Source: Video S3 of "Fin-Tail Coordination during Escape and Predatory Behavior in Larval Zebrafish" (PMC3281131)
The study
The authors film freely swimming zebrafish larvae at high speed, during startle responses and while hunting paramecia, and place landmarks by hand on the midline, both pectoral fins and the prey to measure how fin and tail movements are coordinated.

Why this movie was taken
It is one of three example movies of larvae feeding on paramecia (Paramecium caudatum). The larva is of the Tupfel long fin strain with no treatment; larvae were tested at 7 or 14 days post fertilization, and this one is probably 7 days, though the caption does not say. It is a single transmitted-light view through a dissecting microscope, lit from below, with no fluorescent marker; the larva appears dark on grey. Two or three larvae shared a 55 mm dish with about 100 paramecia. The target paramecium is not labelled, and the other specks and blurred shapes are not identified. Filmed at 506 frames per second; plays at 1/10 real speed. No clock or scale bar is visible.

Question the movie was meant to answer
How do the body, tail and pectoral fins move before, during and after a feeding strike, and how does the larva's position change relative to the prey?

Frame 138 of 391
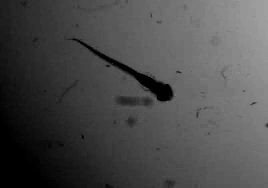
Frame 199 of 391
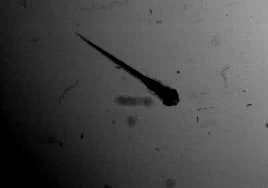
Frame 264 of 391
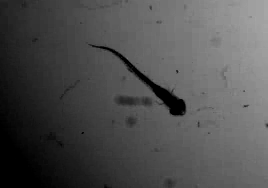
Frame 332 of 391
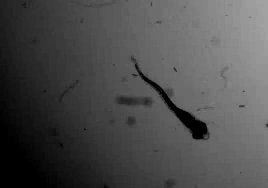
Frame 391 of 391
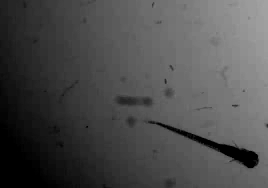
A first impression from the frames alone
The trunk edge becomes beaded during the strike, which may mean the larva rolled about its long axis. Seen: for most of the approach the trunk is an almost uniform dark silhouette, with at most faint beading late on. By frames 335 and 346 a regular row of pale and dark beads runs along one edge, on the larva's right. It is much weaker in the wide left bend (frame 357) and clear again at 368-391. Inference: the larva may have rolled during the lunge, so that a lateral pigment row or the segmented flank comes into view off-centre. The notes treat the strike as motion in the horizontal plane. A roll would matter because it would also change the head silhouette, so the loss of flare after the strike, read as the eyes returning from convergence, could be partly a change of view. Against this, the tail has moved to a brighter part of the field, and a bent body transmits light differently. The beading fades and returns within about 20 ms, which a fixed lighting gradient explains poorly.

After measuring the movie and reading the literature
Larva probably rolls briefly after lunging at prey
In one filmed strike, a zebrafish larva's trunk shows two separate dark lines for about 36 milliseconds just after it lunges at its prey, as if the trunk tilted briefly about its long axis, and the head then stays narrow after the lines have merged again.

First, what is missing: a side view. With one camera and one strike, roll is inferred, not measured.

A larva seen from above normally hides its depth, because pigment and muscle-segment rows overlap into one dark line. In Video S3 that line comes apart briefly. The paramecium is ahead of the snout at frame 329, the mouth gapes at 330-334, and a beaded row separates on the larva's right from 333-334. Between 334 and 351, about 36 ms, the trunk cross-section shows a dark left band, pale gap and right row; by 354 it is one band again. The split passes a depth threshold in 16 of 18 frames, against 0 of 309 earlier and 0 of 9 immediately after.

The simplest reading is a short tilt about the long axis, about 70% likely. Equal brightness gives a split in only 1 of 17 late frames, and the asymmetry persists while curvature passes through zero. Several results go the other way. Trunk width rises again at 364-391 without an equal split, so widening is weak evidence. A lesser split recurs late, in 4 of 8 and 3 of 17 frames in the rear window. The split is 7 of 18 near the abdomen but 18 of 18 further back, so rear-trunk twist rather than whole-body roll is open. The split disappears in the strong left bend, and lasting shortening of the apparent body allows some pitch. Angle, cause and righting mechanism are untested.

The first reader also suggested that loss of head flare could be a viewing effect. The head narrows from about 19.3 to 17.8 px with the split, but remains 17.5 px when the trunk is single-banded and 17.0 px later. A lasting change such as eye de-convergence fits better, though eye angle was not measured.

Beads alone are ordinary, being visible in S1 and S2. The split is absent there, 0 of 279 and 0 of 382 frames, but those are slower strikes.

The paper uses flat landmarks and reports no roll in the text searched or in Figs. 1, 4, 5 and 6. Rolling in larval starts is known, up to about 30 degrees, as is transient roll in swimming and startle. What remains is one probable instance during a feeding strike. It is a caution for flat measurements made just after an explosive strike; their error was not tested.

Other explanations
1. Brighter field as sole cause (~8%). For: late frames in the same brightness widen and partly split. Against: background is 105 in both 334-351 and 376-391, yet the split is 16/18 against 1/17.
2. Bending altering transmission (~5%). Against: curvature runs 9, -5, 11 degrees while asymmetry stays 0.22-0.27. For: the split vanishes in the strong left bend (12-35 degrees), and asymmetry and curvature correlate -0.30 after frame 317.
3. Oblique light plus heading (~3%). Headings of 40 and 47 degrees give 0.15 and 0.25. A standing bias of 0.1-0.15 here and in S1 may be lighting or resting tilt.
4. Pitch or movement through focus (~10%). For: apparent length drops from about 114 to 106 px and stays low, and trunk width stays up late. Against: does not predict a one-sided split that reverses within 40 ms.
5. Rear-trunk twist without head roll: included within the 70%; perhaps a third of it.
6. Compression (~2%): unlikely over 18 consecutive frames of a moving fish.

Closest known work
Nearest: PMC4713831 (passages read), three-camera tracking of a 3-day-old zebrafish larva with oscillating roll up to about 30 degrees during a start. Same: roll in a fast start. Left as new: only that a similar motion probably accompanies one feeding strike.
PMC10621986 (passages read): quartiles of maximum roll change -17 to 14 degrees in free swimming and -30 to 30 in acoustic startle, net change peaking at zero. Same: transient, returning roll. Differs: no roll statistics for prey capture in the passages read.
PMC10006170 (passages read): righting by slight body bend after imposed tilt; no hunting.
PMC6930116, PMC3675323, PMC12237402, PMC7561354, PMC7481021: passages read on prey capture or swimming; no body roll found in what was returned.

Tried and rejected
First segmentation failed in frames with lamp flicker; corrected. Left-right darkness alone depends on midline placement and bending, so edge-aligned profiles were added. Peak count without a depth threshold flagged 119/279 S1 frames, all shallow (max 0.028). Widening was first taken as support for roll; a check shows it recurs without an equal split, so I downgraded it. Bead period and edge offsets were too coarse. Literature search covered open papers only.

